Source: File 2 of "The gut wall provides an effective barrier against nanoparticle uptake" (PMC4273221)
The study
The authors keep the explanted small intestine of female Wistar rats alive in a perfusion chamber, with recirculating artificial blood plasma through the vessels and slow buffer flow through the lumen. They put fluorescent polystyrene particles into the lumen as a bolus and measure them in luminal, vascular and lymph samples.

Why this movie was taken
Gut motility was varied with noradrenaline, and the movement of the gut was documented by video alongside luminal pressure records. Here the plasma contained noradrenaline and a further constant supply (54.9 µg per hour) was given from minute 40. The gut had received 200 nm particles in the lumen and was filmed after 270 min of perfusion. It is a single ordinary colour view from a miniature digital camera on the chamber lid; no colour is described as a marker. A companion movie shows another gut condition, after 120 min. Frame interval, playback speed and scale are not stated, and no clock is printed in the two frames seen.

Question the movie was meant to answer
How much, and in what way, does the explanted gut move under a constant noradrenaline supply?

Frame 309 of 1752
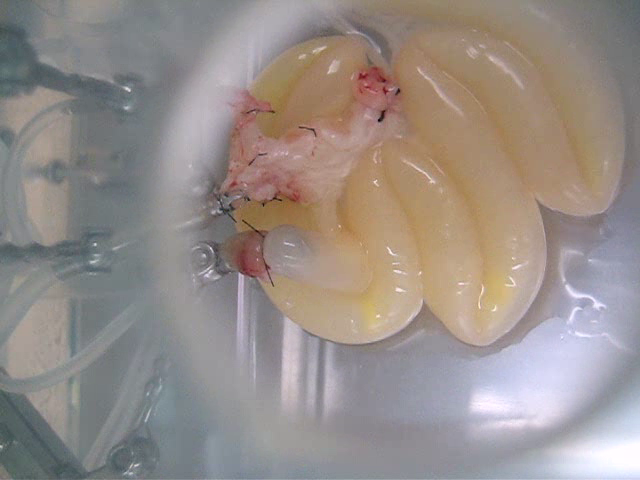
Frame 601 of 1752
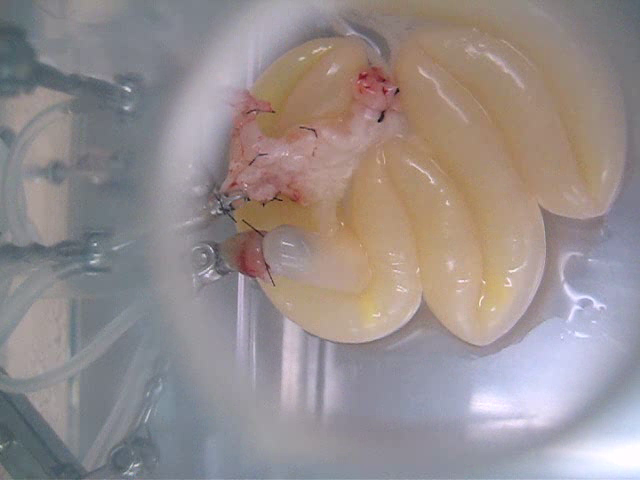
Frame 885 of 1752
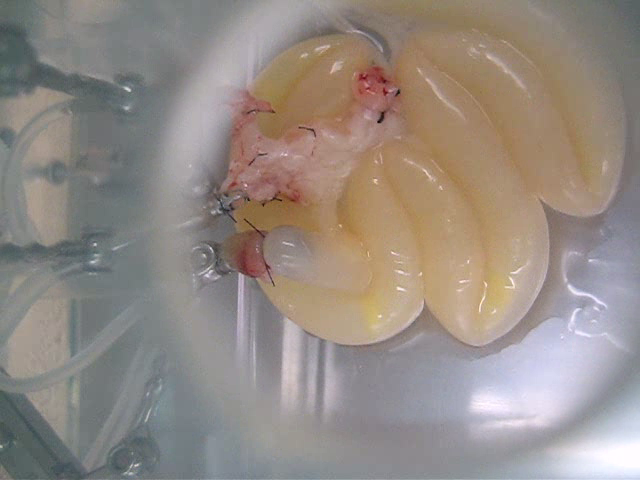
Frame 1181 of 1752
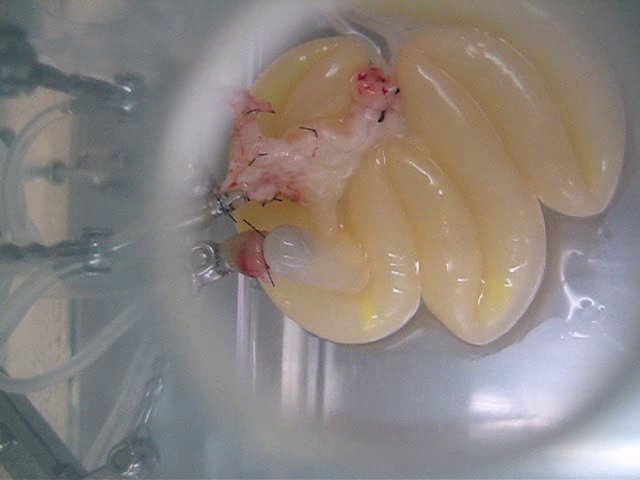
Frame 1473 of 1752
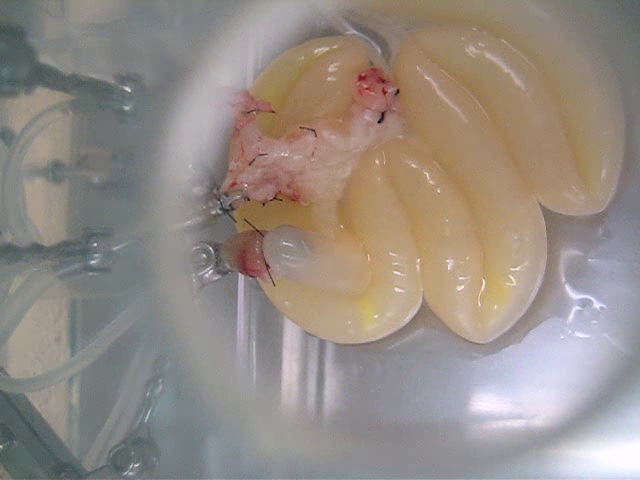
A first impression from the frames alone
Stepwise outward build-up ends in a fast inward release. Seen in the kymograph: the wall makes successive outward scallops, each reaching slightly farther, holds its outermost position at about 990-1040, then draws in quickly to a new inward level and stays near it after one more rocking movement. The early scallops are about one ripple cycle apart, while the last outward phase lasts nearly two. Inference: this looks like ratcheted filling followed by emptying, as if each weak contraction upstream pushes fluid into a compliant bend until stretch recruits a stronger contraction or a downstream resistance opens. Stretch-evoked contraction is established in intestine, but its operation here under noradrenaline is a guess. The notes describe the swings but not the unequal timing or the change to a new level.

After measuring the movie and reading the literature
Gut wall's stepped bulge follows alternating steady beats
One bend of a drug-quieted rat gut bulges slightly further on four successive beats and then draws in sharply, but that draw-in falls on an unbroken contraction rhythm whose pulls alternate strong and weak for a while, so it gives no evidence of a separate filling-and-emptying step.

What cannot be tested comes first. There is no time-aligned pressure, outflow or pump record, the frame interval is unknown, and this is one event in one bend of one gut. Filling and emptying are therefore not measured.

The wall movement is real. Fixed objects stay still to within 0.2 px, while the free wall beside the cleft reaches peaks at frames 886, 934, 988 and 1033, each a little farther, then draws in 5.7 px by frame 1069, its largest inward swing.

The timing argues against a separate release. Ten inward strokes between frames 844 and 1318 are spaced 51-54 frames apart, and the release is one of them. The apparently long last bulge is two beats with a weak pull at frame 1000 between them. Strong and weak pulls alternate. The later inner position had been held at frames 500-700, and the wall returned outward after 1600.

If fluid were driven into a visible neighbour, that loop should enlarge unusually. None of eight neighbouring-loop probes did. Part of the motion is a 1.5-2 px limb shift with no visible narrowing where width could be read; the rest is local to the apex.

The moving walls share a rhythm of 51.8 frames, and 9 of 13 probes show a slower one at 111-114.5 frames. Adding the slower rhythm raises explained variance around the event from 0.59 to 0.80. My simplest explanation, two rhythms merely adding, did not survive fully: at four of five probes on this bend the alternation exceeds surrogates with the same spectrum, and across 13 probes the release is outsized at p=0.026. These tests came after the event was noticed. Against exact alternation, its run length is not unusual, phase locking is absent, and the slow rhythm lies nearer 2.18 than 2 beats. I conclude that contraction strength at this bend was modulated for a while at about half the beat rate. The mechanism is untested.

In the high-motility companion, rising peaks before a large drop occur at 7 of 9 probes, as expected by chance. They are no mark of a ratchet.

The paper reports only reduced motility; its pressure figure cannot resolve beats. The nearest work, PMC7494877, shows waxing and waning intestinal contractions where pacemakers desynchronise. What remains new is the near-two-beat modulation, seen here once. Longer recordings with known timing and pressure would decide whether it is period doubling.

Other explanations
1. Ratcheted filling with stretch- or resistance-gated emptying, about 10%. Needs time-aligned pressure or outflow: not available, so untested. For: rising peaks; outsized stroke (p=0.026). Against: on-beat timing; the stroke at f1000 is weak although the wall is nearly as far out, and the strong f1156 stroke starts less bulged; 0 of 8 neighbouring-loop probes enlarges unusually (rank 7th or lower of 26 beats; no significant positive link, rho <=0.30, p>=0.14). Hidden loops and outflow are unseen.
2. True period-2 alternation, about 20%, a special form of the best explanation. For: 4 of 5 bend probes and Md, Me (p 0.035, 0.045) against surrogates. Against: run length, phase locking and 2.18 ratio as above; post hoc and uncorrected.
3. Whole-bend sliding: camera excluded. Partial limb shift is seen: inner-loop edge -1.7 px, cleft crease -1.5 to -2.0 px against -5.2 px wall, so visible limb width near y275-285 hardly changes. This speaks against simple narrowing there. About 3.5 px is local to the apex by subtraction. Tube narrowing versus lengthwise shortening: untested.
4. Pump or chamber rhythm causing the slower component, about 10%: no pump record. The suture shows 0.009 px at that period, against about 0.5 px at the wall.

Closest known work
PMC7494877 (opened in passages), nearest: diameter maps of small intestine in which contraction amplitude waxes and wanes where neighbouring pacemaker regions desynchronise, with lower-sideband spectra. Same: steady fast contractions, strength modulated by a slower beat. Differs: modulation envelopes ending in missed waves, ten examples from different intestines; here about every second beat, one bend, no missed beat shown. Left as new: only the near-2-beat modulation.
PMC3989585 (opened in passages): slow-wave amplitude set by the phase of a lower-frequency rhythm, with rat clusters after decanoic acid; its slow rhythm is much slower.
PMC1839083 (opened in passages): guinea-pig intestine fills to a pressure threshold, then an emptying wave with a pressure spike; what the first reader's idea would need, not shown here.
PMC10703907 (opened in passages): mouse intestine with pressure, wall motion and droplet discharge recorded together, showing filling and discharge phases; the measurements missing here.
PMC3991651 (opened in passages): pendular longitudinal contractions in rat duodenum.
PMC7817771 (abstract only): clustered myogenic contractions in mouse intestine.

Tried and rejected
Chroma edge tracking was too noisy, replaced by brightness-gradient tracking. Probes Lb and Rr followed static edges and were dropped; one companion probe had a tracking jump and was dropped in a check. Optical flow was used only for direction and locality. Neighbour enlargement: none. Global 1:2 phase locking: not significant at this bend. Inward velocity skew is present at Le, Lf, Lg and Lh (p<=0.04) and not significant at the other 9 probes; it partly supports quick inward strokes at this bend. Pure linear superposition: rejected at 4 of 5 bend probes. Calibre of both limbs: no second free wall, only creases. Pressure alignment: no usable record.

